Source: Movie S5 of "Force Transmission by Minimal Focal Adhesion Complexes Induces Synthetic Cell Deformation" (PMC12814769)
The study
The authors build a cell-free system from purified proteins on giant unilamellar vesicles (GUVs) containing PIP2 and integrin β1 tails. Kindlin-2, talin-1, FAK, paxillin, zyxin and VASP are added in steps to form focal adhesion-like complexes, followed by actin. They test how these complexes behave mechanically.

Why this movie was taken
Nonmuscle myosin IIa (NMM2) is added to a GUV that already carries complexes and an actin network. NMM2 was used at 0.05 or 0.5 µM; which applies here is not stated. Four panels, left to right: greyscale (not labelled; probably fluorescent integrin β1 tails), magenta (paxillin, marking the complexes), yellow (actin), and a magenta/yellow merge. Part of one vesicle is shown; related figure images are z-projections. The printed clock runs from 0 to 15 min over 6 frames; 0 is probably about the time of myosin addition. Scale bar 5 µm.

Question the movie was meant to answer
What happens, if anything, to the actin, the complexes and the vesicle surface after myosin is added?

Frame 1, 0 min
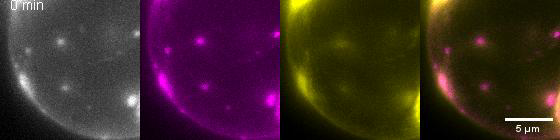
This vesicle carries a minimal focal adhesion on its outer surface, stripped of the cell. PIP2 and integrin β1 tails anchor kindlin-2 and talin-1. FAK and paxillin join this layer, while talin, zyxin and VASP provide links to actin; in cells, VASP also promotes filament elongation. In cells, nonmuscle myosin II assembles into bipolar filaments that slide actin filaments past one another, so a network anchored through talin transmits tension to the integrins. Here the tails sit in a fluid bilayer with no matrix behind them, so a pull could cluster or drag complexes, bend the membrane, or tear actin free.

At the start, the complexes are already condensed into discrete paxillin foci scattered over the membrane, plus a larger elongated patch along the vesicle edge. The greyscale signal, probably the integrin tails, matches these sites, consistent with receptor and adaptor co-clustering. Actin is uneven: it is strongest in a mass on the edge beyond the elongated patch and along an arc on the far side, and only faint at most small foci, so the complexes probably differ in how much actin they hold. A wider movie of this same vesicle shows that the arc is the rim of a smaller actin-coated vesicle overlapping this one, and the largest far-side complex sits against that rim. The visible outline is smoothly rounded, but one very faint line already crosses the face, so slight wrinkling may have begun; one frame cannot show whether myosin is already pulling.

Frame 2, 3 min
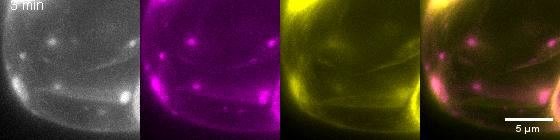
The actomyosin network is probably now pulling on the membrane through the complexes. Linear structures cross the vesicle face: one, only faint at 0 min, slants toward a focus on the far side, and another spans from near the elongated edge patch toward the large complex opposite. Along the slanting line, actin, paxillin and the probable integrin signal coincide, so it is more likely a membrane fold or ridge with actin along it than a free actin bundle. Along the lower structure, paxillin and integrin mark a ridge, while the clearest actin line runs up to about 0.9 µm below it near the middle and joins it toward the large complex. Actin may lie along the other margin of that fold, or the fold may have moved between exposures of the different channels. The lower outline has also flattened.

Most foci shift sideways with the edge by almost 1 µm. Debris outside the vesicle moves about half as far, so field drift explains only part of this. The two largest foci on the far side come closer together by about 1 µm, as inward pulling or surface buckling would produce. The foci stay compact, so the complexes have not visibly come apart. Myosin sliding filaments between membrane anchors fits this, though rotation, a focus change or osmotic slackening could contribute.

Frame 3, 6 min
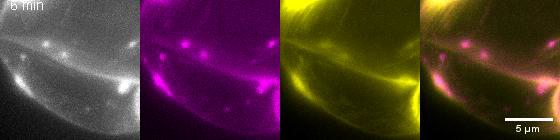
The surface has now buckled along one dominant crease, as expected if myosin is contracting an actin network that stays attached to the membrane. A continuous ridge runs from the near edge, above the elongated patch, to the large complex opposite. Actin, paxillin and the probable integrin signal all follow it, supporting folded membrane over a free actin cable. It may be the earlier lower ridge, shifted and sharpened; the slanting line is no longer distinct.

The movement is local: if it is the same focus, the one beside that ridge travels about 3 µm, roughly halving its distance to its neighbour, and the large complex shifts about 1 µm the same way, while the edge patch and the upper far-side focus barely move. Drift alone cannot explain this. Actin brightens where the crease meets the large complex, probably through compaction or overlapping membrane. The foci remain compact, so the complexes are carried with the surface without visibly breaking up. Osmotic slackening could make folding easier.

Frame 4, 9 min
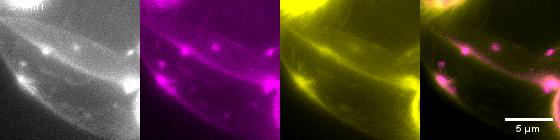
The fold now grows from a single crease into a band with two edges, as if membrane had been drawn over into a flattened pleat. A fainter second edge, absent at 6 min, runs roughly parallel to the crease on the side toward the actin-rich mass, about 2 µm away, and reaches the region of the upper far-side focus. The surface between the two edges carries more probable integrin, paxillin and actin than the surface on either side, which fits overlapping layers of membrane with its bound actin. Because the view is probably a projection, a second fold at another depth could look similar.

The crease also swings: its near end moves more than 2 µm toward the actin-rich mass on the vesicle edge, and it now runs through a paxillin focus that lay beside it at 6 min. Actin along the near half of the crease brightens, most at that focus, so the complex probably anchors or concentrates the network there, although membrane folding over it would look similar. If identities hold, its neighbour moves about another 1.4 µm away from the lower outline, broadly continuing its earlier course, and ends up between the two edges. Their gap therefore widens from about 2 to 3 µm while folding continues, so the complexes are carried with the folding surface rather than simply drawn together.

The actin-rich mass, which also contains paxillin, grows brighter and broader, possibly because contraction gathers material there, though the whole actin signal also rises. The large complex stays compact and attached to the crease, so no detachment is visible.

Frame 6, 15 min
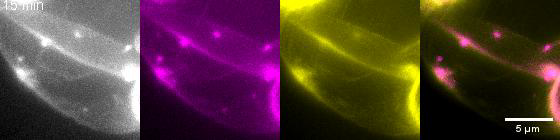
The actomyosin-coated membrane largely keeps its fold over this interval. The crease still links the same paxillin focus to the large complex, and the second edge still bounds a band about 2-2.5 µm wide, so the pleat neither opens nor widens much. Actin along the crease keeps nearly the same strength above its surroundings, and the same uneven pattern, brightest near the crease focus. The local gathering of actin has therefore levelled off. Fainter wrinkles show below the crease, with actin and probable integrin along them, so the surface is not perfectly taut beside it.

Every identifiable focus shifts the same way by about 0.5-1.4 µm. Debris outside the vesicle shifts about 0.7 µm in the same direction, so most of this is drift of the field. The smaller remainder is local: the large complex and the focus above it close by about 0.5 µm, while the focus inside the band moves up to about 0.8 µm further from the crease. Such mixed changes suggest uneven tension or slow refolding rather than uniform shortening. The actin-rich mass beyond the crease occupies less of this view because drift carries it out; in the wider movie of the same vesicle its bright area does not shrink, so its earlier growth has not reversed.

The paxillin foci stay compact with the probable integrin signal, and actin stays on the crease. Any myosin pulling has therefore deformed the surface without visibly tearing the complexes off, though without a matched no-myosin control the folding cannot be firmly assigned to the motor.

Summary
This vesicle is a reduced focal adhesion: integrin tails and PIP2 anchor kindlin and talin, paxillin and its partners join them in clusters, and talin, zyxin and VASP link these to actin. Myosin II can slide the actin filaments, and because no matrix holds the integrins in place, its force can move the complexes and bend the membrane.

At 0 min the surface was rounded, with discrete paxillin foci, uneven actin and a faint line across it. By 3 min linear folds crossed the surface and the lower outline had flattened. By 6 min one crease dominated, reaching the large complex, and a nearby focus had moved about 3 µm if its identity is right. At 9 min the crease had swung toward the actin-rich mass on the edge, ran through a paxillin focus, and had gained a second edge, leaving a band about 2 µm wide that was richer in integrin, paxillin and actin. By 15 min this pleat persisted with little further change; most later motion was field drift, since debris outside the vesicle moved too. The main reshaping came in the first 9 min and then settled into a lasting fold.

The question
The movie answers partly. After myosin addition, the membrane folds and its outline loses its smooth curve (0 versus 3 and 6 min). A wider movie of this same vesicle shows the outline drawn out to a point where the crease meets it. Actin along the crease strengthens up to 9 min, then holds steady. Complexes move relative to one another, most clearly from 3 to 6 min, yet stay compact and on the membrane, without visible actin detachment. This fits contraction transmitted through the complexes to the membrane; in other vesicles, actin networks that slip on the membrane form asters without deforming it (PMC11236970). Two other vesicles given myosin also fold, whereas one imaged while actin assembled, before any myosin, stays round for 20 min. That comparison favours the motor but is not a matched control. Myosin is unlabelled, a faint line exists at 0 min, and osmotic slackening, rotation or focus change could contribute. Tension was not measured.

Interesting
1. Paxillin foci sit on the crease at 9 and 15 min. Complexes may act as anchors that set where the membrane folds, or the fold may simply have swept onto one. In another myosin-treated vesicle, a fold also comes to run through several foci that were already there, so the association recurs. Confidence is moderate for the association and low for cause. Fast 3D imaging, and vesicles with actin and myosin bound by a uniform linker instead of complexes, would test this.

2. From 9 min the crease and a fainter second edge enclose a band in which probable integrin, paxillin and actin are all brighter than on either side. Overlapping layers in a flattened pleat explain this more simply than a fold that blocks diffusion, because all three signals rise together and the bright region has two edges. Confidence is moderate. An inert lipid dye with 3D imaging would show the layers, and photobleaching inside the band would test exchange.

3. The edge patch becomes shorter and about a quarter wider by 15 min than at 0 min, while its paxillin area changes little and most small foci keep their width. Its ragged look is exaggerated in the merge, whose contrast changes between 6 and 9 min. Large patches may rearrange under load, although a changed viewing angle could explain it. Confidence is low. Photobleaching and 3D tracking of both sizes, with and without blebbistatin, would help.

